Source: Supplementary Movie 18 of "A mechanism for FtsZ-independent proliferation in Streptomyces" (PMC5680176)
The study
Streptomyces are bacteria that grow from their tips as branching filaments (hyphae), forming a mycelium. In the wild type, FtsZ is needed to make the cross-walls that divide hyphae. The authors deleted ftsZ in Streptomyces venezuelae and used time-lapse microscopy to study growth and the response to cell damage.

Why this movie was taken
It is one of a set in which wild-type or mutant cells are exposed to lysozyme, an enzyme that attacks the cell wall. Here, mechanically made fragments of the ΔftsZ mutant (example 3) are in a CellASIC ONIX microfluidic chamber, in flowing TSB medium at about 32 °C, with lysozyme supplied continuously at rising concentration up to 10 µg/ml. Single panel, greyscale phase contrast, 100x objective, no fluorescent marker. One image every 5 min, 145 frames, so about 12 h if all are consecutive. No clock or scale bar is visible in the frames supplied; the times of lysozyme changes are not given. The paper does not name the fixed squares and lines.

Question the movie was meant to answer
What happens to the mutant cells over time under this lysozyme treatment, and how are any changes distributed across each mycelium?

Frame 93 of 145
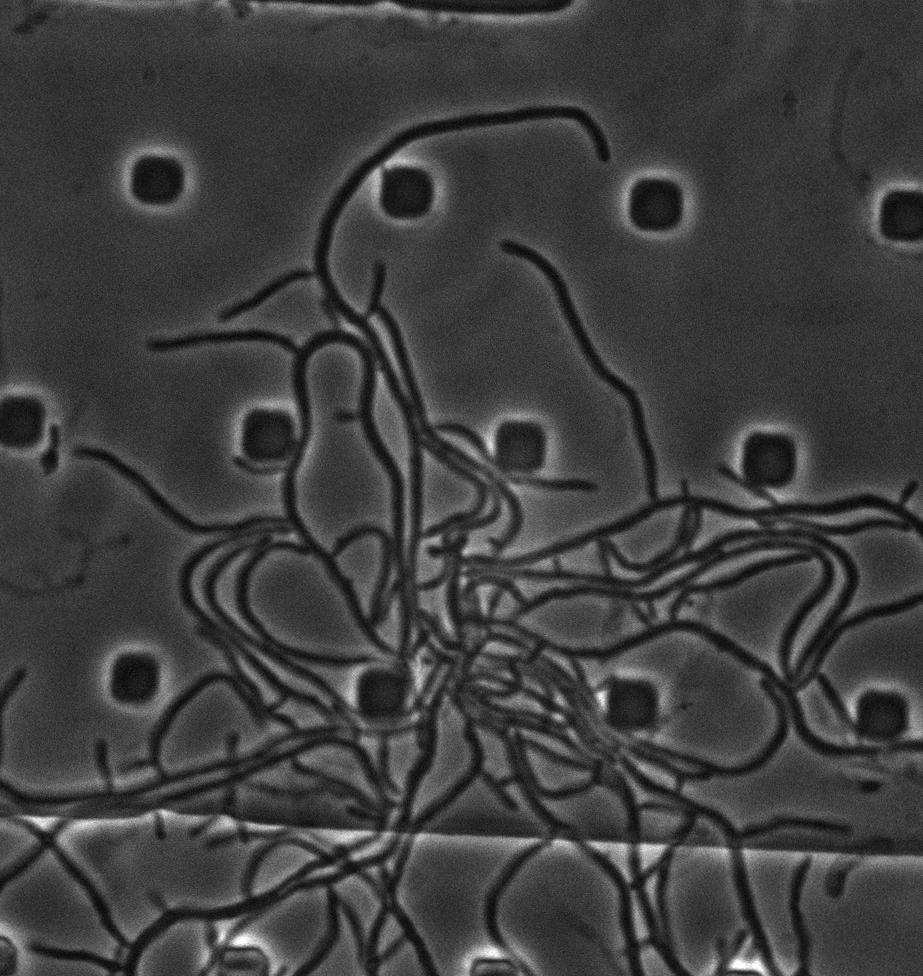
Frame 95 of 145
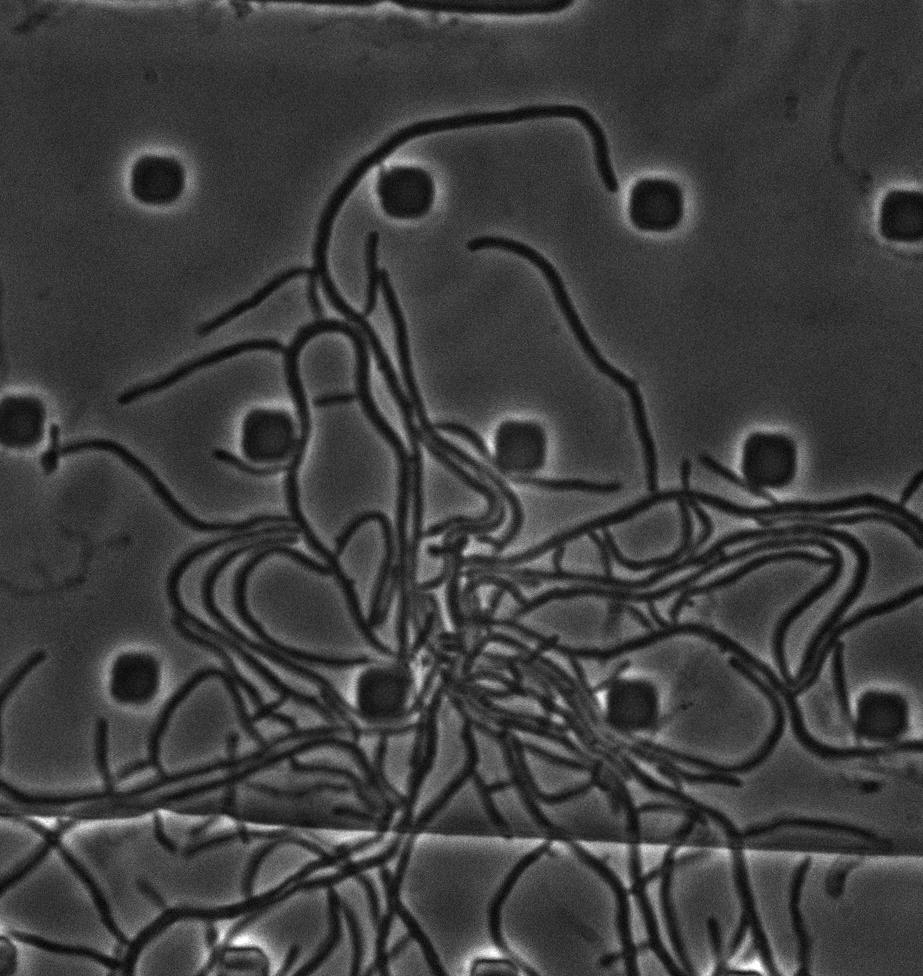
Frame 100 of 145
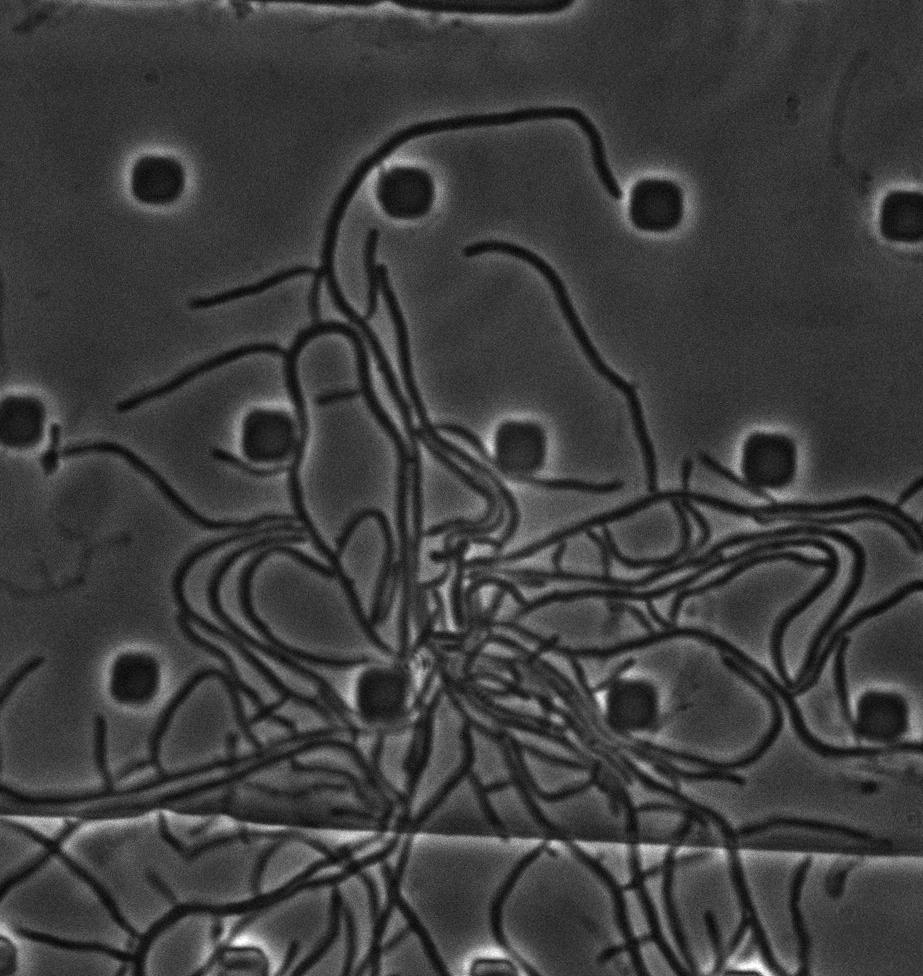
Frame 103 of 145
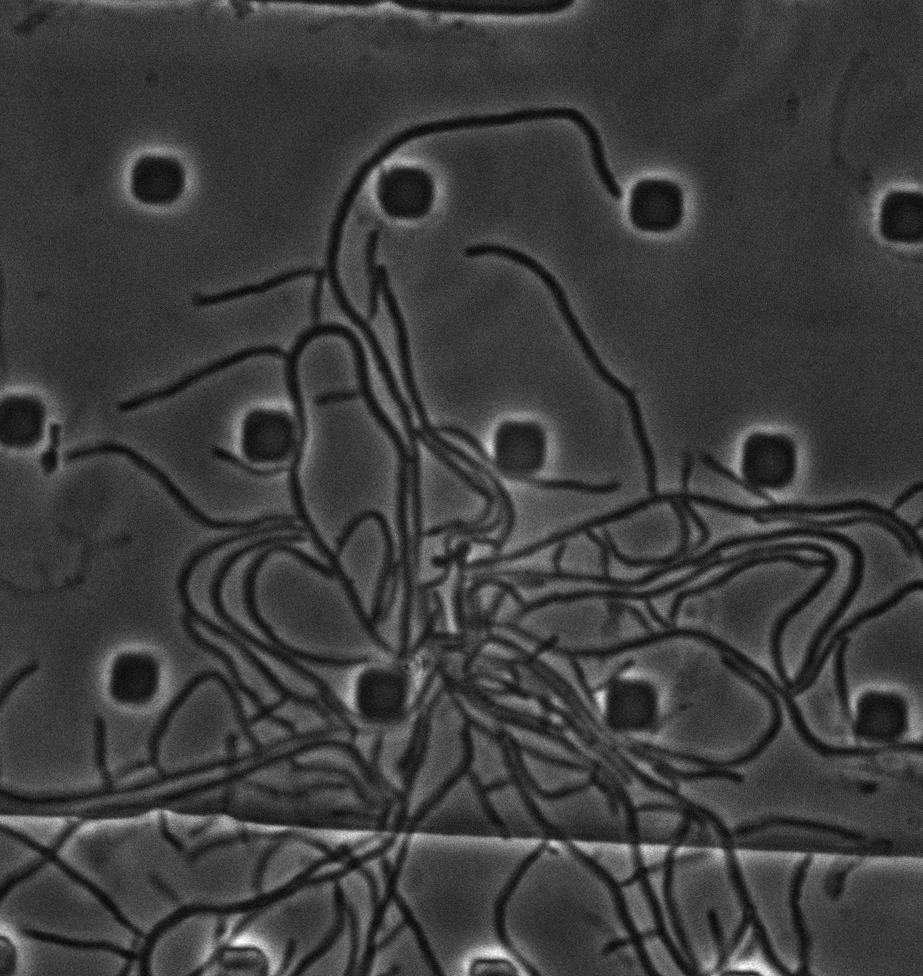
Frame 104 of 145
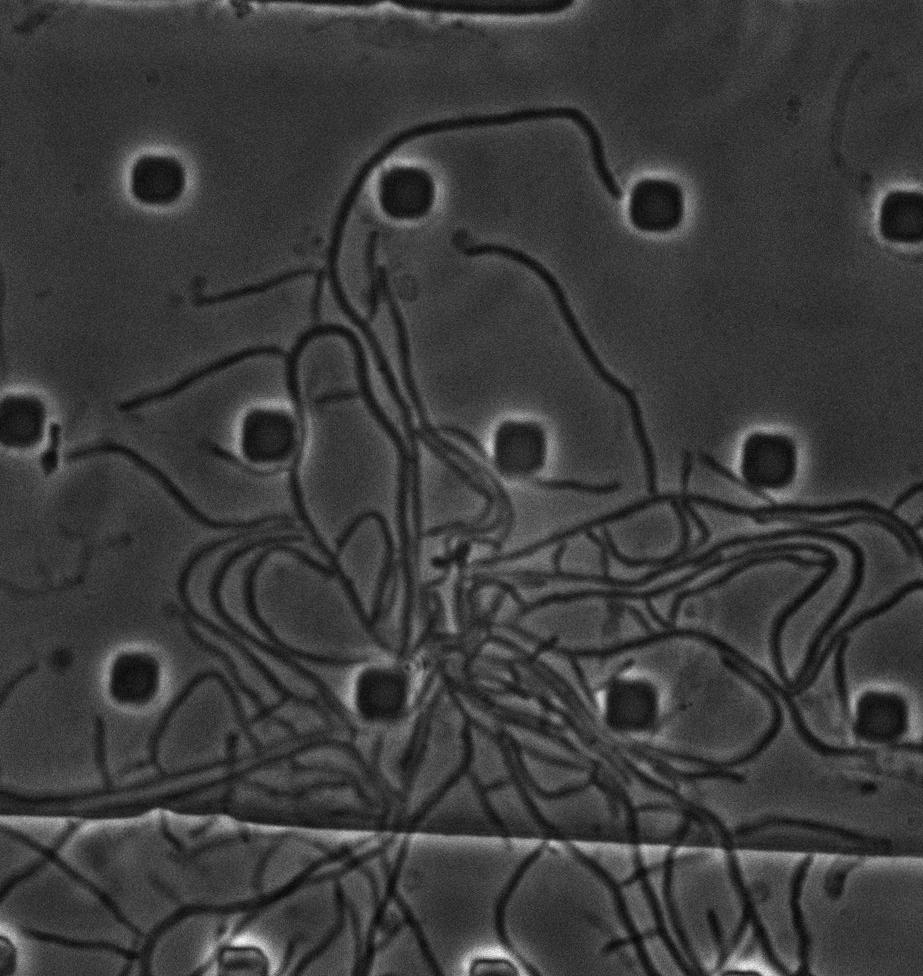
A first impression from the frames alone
The oldest part of the mycelium may have failed first, about when growth stopped. In the close-ups a pale strip becomes prominent directly below the fork from about frames 93-95, strengthens by 99-103, and remains visible at the same place after emptying. A simple bright gap between two dark hyphae should lose contrast when they pale. Granular material also lies beside the adjacent pillar from about frames 91-93. One reading is that part of the old parent stem emptied or leaked before the tip ruptures at 104, supplying the hidden break that could lower turgor through connected cytoplasm. This competes with the earlier note that the stem was still dark at 103; overlap and phase halos make it tentative.

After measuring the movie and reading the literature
The oldest stem pales first, but only late
In one lysozyme-treated mycelium of a bacterium that makes no cross-walls, the original stem seems to lose its contents about 5 to 10 minutes before most of the network, but well after growth has stopped, and the pale strip that suggested an earlier failure is only the bright gap between filaments.

Stem-first paling was seen in one of five mycelia examined; Movie 19 goes against it and three cannot tell. No leak marker was available, so breach and cause are untested.

The first reader saw a pale strip below the fork and asked whether the founding stem had emptied before the tips burst, about when growth stopped. At full resolution the strip is not inside the stem. It is the gap between the stem and hyphae on its left, present from about frame 37 and squeezed into a bright slot when new hyphae grow in at 92-95. The stem runs beside it as a dark hypha until 102. The slot's excess brightness falls by about two thirds between 95 and 107 as the hyphae pale, leaving a weak residue. The granular patch by the next pillar is a crowded bundle of growing branches. So the visual evidence offered is a phase-contrast artefact.

The idea behind it may be partly right, at a later time. I followed local darkness at 6,665 points with a minimum filter that tolerates small movements. The lower stem reached half-paling at frame 103.0 and the upper stem at 103.9, against 104.7 overall. Of 175 windows, ranks one, two and four lie on the stem; rank three does not. Between 102 and 103 the lower stem lost much of its contrast while an adjacent branch stayed dark. Clear tip blebs appear at 104 and most hyphae pale by 105. Against this, an earlier fixed-mask measure, upset by movement, did not single out the stem, a new branch lies along the lower stem, and age by itself does not predict paling.

The stem cannot be shown to explain the growth stop. Growth falls at 96 and is almost nil by 98, with several patches moving back towards the centre. The stem is then still dark, for about five more frames. An invisible leak, loss of wall tension or a change in lysozyme supply all remain possible.

In Movie 19 the core pales no earlier than the edges and keeps the last dark hyphae. Movie 17 lyses within one interval; Movies 16 and 20 do not resolve it.

The source describes single-step lysis and, in other colonies, arrest 'as if turgor was lost' without paling; its figure of this mycelium shows only before and after. It gives no order of failure, but does describe lysis of hyphae beneath branches. What is left as new is a modest timing, in a single example.

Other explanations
1) The strip is an emptied parent stem (first reader): rejected; the stem is dark beside it to 102 and the gap predates the event by more than 50 frames. About 3%. 2) The stem moved out of focus at 102-103 rather than emptying: a small shift of several patches at 101-102 makes this possible, but the adjacent branch stays sharp and dark and the stem never recovers. About 20%. 3) Lysis starts at several weak points and the stem is one by chance: early windows at (960,320), (840,320) and (720,240-280), no age effect and Movie 19 all favour this. About 45% as the reason the stem was early. 4) A leak without loss of phase darkness, anywhere, lowered turgor at 95-98: compatible with arrest and recoil, cannot be located in phase contrast. 5) Growth stopped because of a lysozyme step or a change in flow or medium, with elastic recoil: switch times are not given; cannot be excluded.

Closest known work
PMC5680176 (opened, source, nearest): same movie; reports single-step lysis, arrest without paling in other colonies, and lysis of hyphae under surviving branches. Left as new: only the 5-10 min stem-first order, in one mycelium. PMC8748795 (passages opened): S. venezuelae without SepX lacks cross-walls and shows frequent lysis throughout the mycelium; no stem-first order in the passages read. PMC1249576 (passages opened): propidium iodide shows early death in young hyphae and later death in colony centres of S. antibioticus; developmental death over hours, not lysis over minutes. PMC4909990 and PMC4990651 (abstract openings only): membrane compartments in hyphae, which could let a stem fail apart from its branches.

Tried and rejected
Fixed-mask paling times were confounded by movement at 101-102 and gave early values elsewhere (bottom right 0.51 at 102, against 0.24 and 0.28 in the stem), so they do not support stem-first; replaced by the moving minimum, where bottom right is 0.11 at 103. Patch motion failed on the pillar patch and on the left Y while hyphae grew; only high-correlation patches used. First motion script failed. Age against paling time: no useful relation. A dark swelling on the lower stem at 93-99 looked like bulging but is a new branch growing along it. Small granules beside the left pillar at 98-105 could not be assigned to a leak, nor excluded as one. The Movie 19 'low right' region includes a second mycelium, so only its other regions are a fair comparison.

